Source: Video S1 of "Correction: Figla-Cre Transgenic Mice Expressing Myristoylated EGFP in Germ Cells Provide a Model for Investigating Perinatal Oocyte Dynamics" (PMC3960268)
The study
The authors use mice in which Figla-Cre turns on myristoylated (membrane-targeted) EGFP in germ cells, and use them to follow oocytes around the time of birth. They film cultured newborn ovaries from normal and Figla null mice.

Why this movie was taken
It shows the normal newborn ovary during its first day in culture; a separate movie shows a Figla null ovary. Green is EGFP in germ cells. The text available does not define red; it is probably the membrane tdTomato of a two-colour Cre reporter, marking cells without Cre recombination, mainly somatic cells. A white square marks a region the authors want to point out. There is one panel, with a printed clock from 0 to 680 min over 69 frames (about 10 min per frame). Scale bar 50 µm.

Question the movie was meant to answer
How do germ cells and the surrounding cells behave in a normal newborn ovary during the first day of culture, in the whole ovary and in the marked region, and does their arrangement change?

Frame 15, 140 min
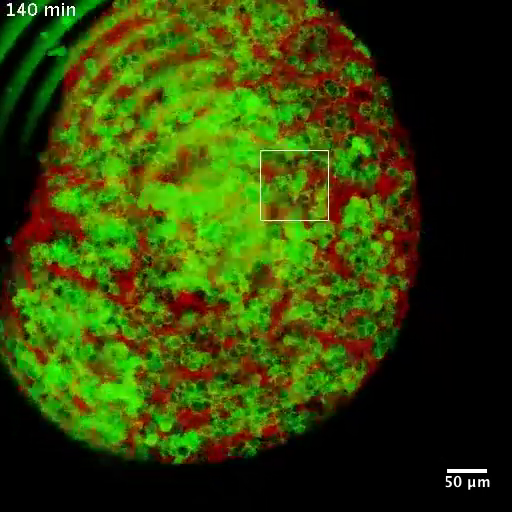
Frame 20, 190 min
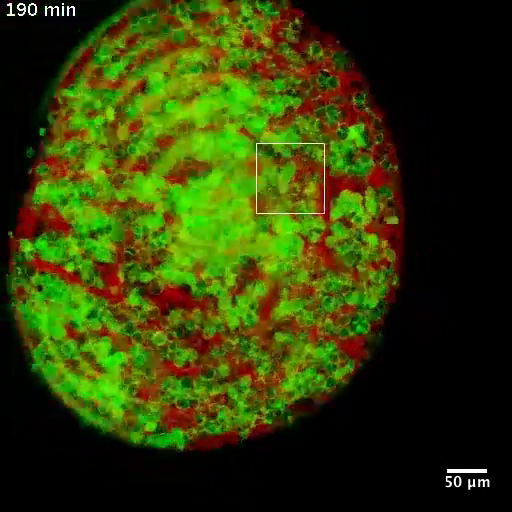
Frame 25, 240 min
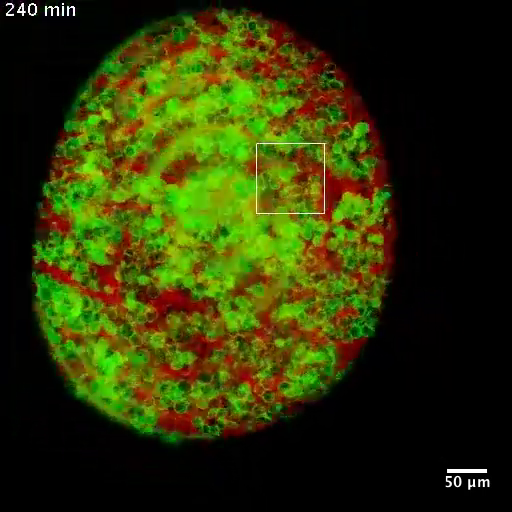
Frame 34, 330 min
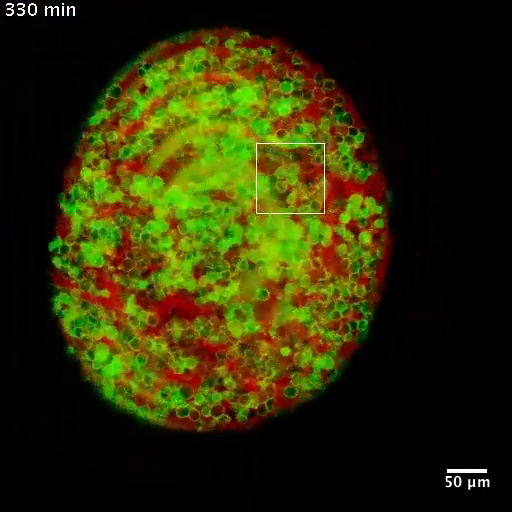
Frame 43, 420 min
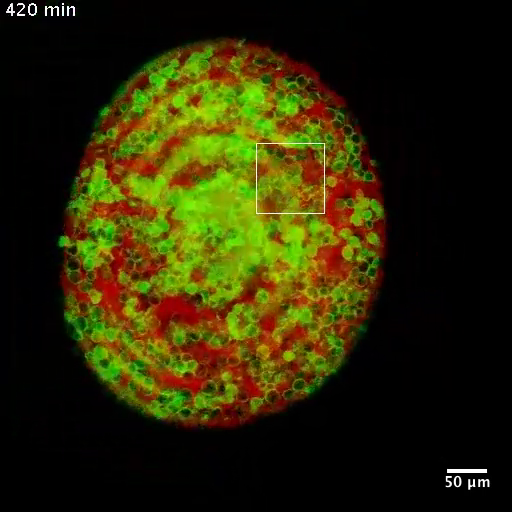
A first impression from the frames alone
The explant rounds up while its interior tissue spreads, carrying oocyte groups apart and over the edge. The indented flank seen from 0 min is nearly gone by about 290 min. The imaged outline becomes a smooth oval and changes little after about 420 min. Over the same period the measured gaps between interior groups grow, by roughly 12-20% over the movie, so uniform contraction does not fit. Explants are known to round under surface tension or a contractile surface layer. My inference is that a rounding surface draws tissue over the rim and stretches the visible face. This could loosen nests mechanically without any oocyte crawling. A change in the imaged section of a dome could explain the shrinking outline, but it explains the growing gaps less easily.

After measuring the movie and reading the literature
Newborn ovary's "rounding" is mostly an imaging-depth shift
A filmed newborn mouse ovary seems to shrink and round up, but its edge mostly slides across tissue that stays put as the imaged depth shifts, leaving only a modest outward spreading of about 5-10% that is real but unexplained.

The reader saw an explant round up while its interior spread, and proposed that a rounding surface carries oocyte groups apart. No z-stack, height or tension data exist here, so the mechanism cannot be tested; what can be tested is whether edge and cells move together.

They mostly do not. Between frames 24 and 43 the edge moves in 20-23 px, while tissue 30-80 px inside it moves slightly outward; the edge passes over 23 of 29 patches that began within 15 px. A true retraction would carry its tissue along. The outermost tissue does partly follow: 18 of those 29 patches move inward, on average a third as far as the edge. Some real retraction, or tracks stuck to the edge, therefore remains.

The movie projects 9-11 slices 10 um apart, and the upper-left dome shows bands that I read as depth contours. They move outward at first, then inward; five pass a fixed point by frame 42, suggesting a shift of about 50 um. Outline area follows band position in both directions (levels 0.97, frame steps 0.77). This is directly visible in only 2 of 9 sectors; one more is partial and in six no travelling band can be followed. The Figla null outline jumps 45% in one frame, as refocusing would do. I put an axial shift as the main cause at about 0.75. Drift, settling and loss of height remain indistinguishable. The oval's eccentricity hardly changes, although its outline becomes smoother.

The spreading is partly upheld. Within 140 px of the centre, gaps grow about 5% in each of three intervals, against 0.2% in a synthetic null. The direct frame 16-69 gain is 5-9%, short of the claimed 12-20%, uneven, and absent within 60 px of the centre. Within 120 px only about 1% comes during frames 16-36, when the outline changes most; most comes later. In frames 43-69, 67 of 92 patches 15-80 px inside the edge move outward, so transport toward the edge is seen; its cause is not.

Growth is possible, but individually followed oocytes are inconclusive. Slumping or unmeasured tilt is also possible. The one null ovary spreads by 1-4% per interval, so normal Figla function is not required in that sample.

The passages read in the paper do not report this; its figures were unavailable. The nearest study opened follows oocytes separating individually. I score it low: the headline is largely an imaging effect and the remainder is small and unexplained.

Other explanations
1. Rounding under surface tension or a contractile layer, pulling tissue over the rim (about 0.15 as main cause). Tests needed: height or volume, myosin inhibition; not possible here. For: solidity rises, outermost tissue moves inward f24-43, and tissue moves outward toward the rim f43-69, 67 of 92 tracks. Against: eccentricity flat; most spreading comes after the outline change (f16-36 only +0.9%, f36-68 +4.8 points within 120 px), though the f5-16 spreading of 5.4% precedes it.
2. Growth or swelling (about 0.4 as contributor to spreading). For: mean detected ring radius 4.47-4.68 px (f4-16) to 4.99 (f69), SEM about 0.15; the paper mentions oocyte growth. Against: 42-62 rings per frame, selection changes with focus; followed oocytes inconclusive, +0.34 +/- 0.26 px (n=23) and -0.13 +/- 0.33 (n=12); uniform growth does not predict the uneven strain.
3. Slumping or flattening (about 0.25). For: outward movement in both genotypes. Against: contour spacing in the upper left is steady at 23-24 px after f36, which shows no flattening there; height unmeasured.
4. Projection or tilt alone producing the spreading (about 0.2). For: large z-shift; slope unmeasured at bottom and right where spreading is largest. Against: slope read from bands about 19 degrees, limiting the gain to about 5.5% in one direction (inference); spreading continues when contours are nearly stable.
5. Tracker error: small in the synthetic null, 1.002; but the synthetic sequence had no depth change, and tracks at the top can lock on to bands.

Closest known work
Nearest: PMC12796176 (opened, keyword passages). Same: live 4D imaging of perinatal mouse ovaries in culture, attached oocytes separate and move in different directions, some leave view as the ovary develops. Differs: follows oocytes individually, with no tissue-strain map in the passages read; my remainder is a 5% common outward extension, unexplained. PMC3882233 (opened in parts): same movie, read as cyst breakdown. PMC11285874 (opened, passages): surface-tension-driven flows in dome-shaped cell aggregates, a general version of rival 1. PMC10022679 (not opened, abstract): axial drift is a known, correctable problem of 4D microscopy. PMC13226715 (opened, passages): fetal ovary imaging; no whole-organ spreading in the passages returned.

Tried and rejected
Chained TVL1 optical flow gave area ratios of 0.18-0.45 and large residuals, probably by locking on to bands; discarded, although its contraction in f1-43 is opposite to the template tracks; in f43-69 it agrees (area 1.04-1.08 beyond the centre). First ring detector found too few oocytes; next version crashed, fixed in a check. Mask solidity as notch measure replaced by hull depth, still noisy. My first-draft general claim that the rim follows bands was narrowed after the nine-sector test: it is directly shown in 2 of 9 sectors.

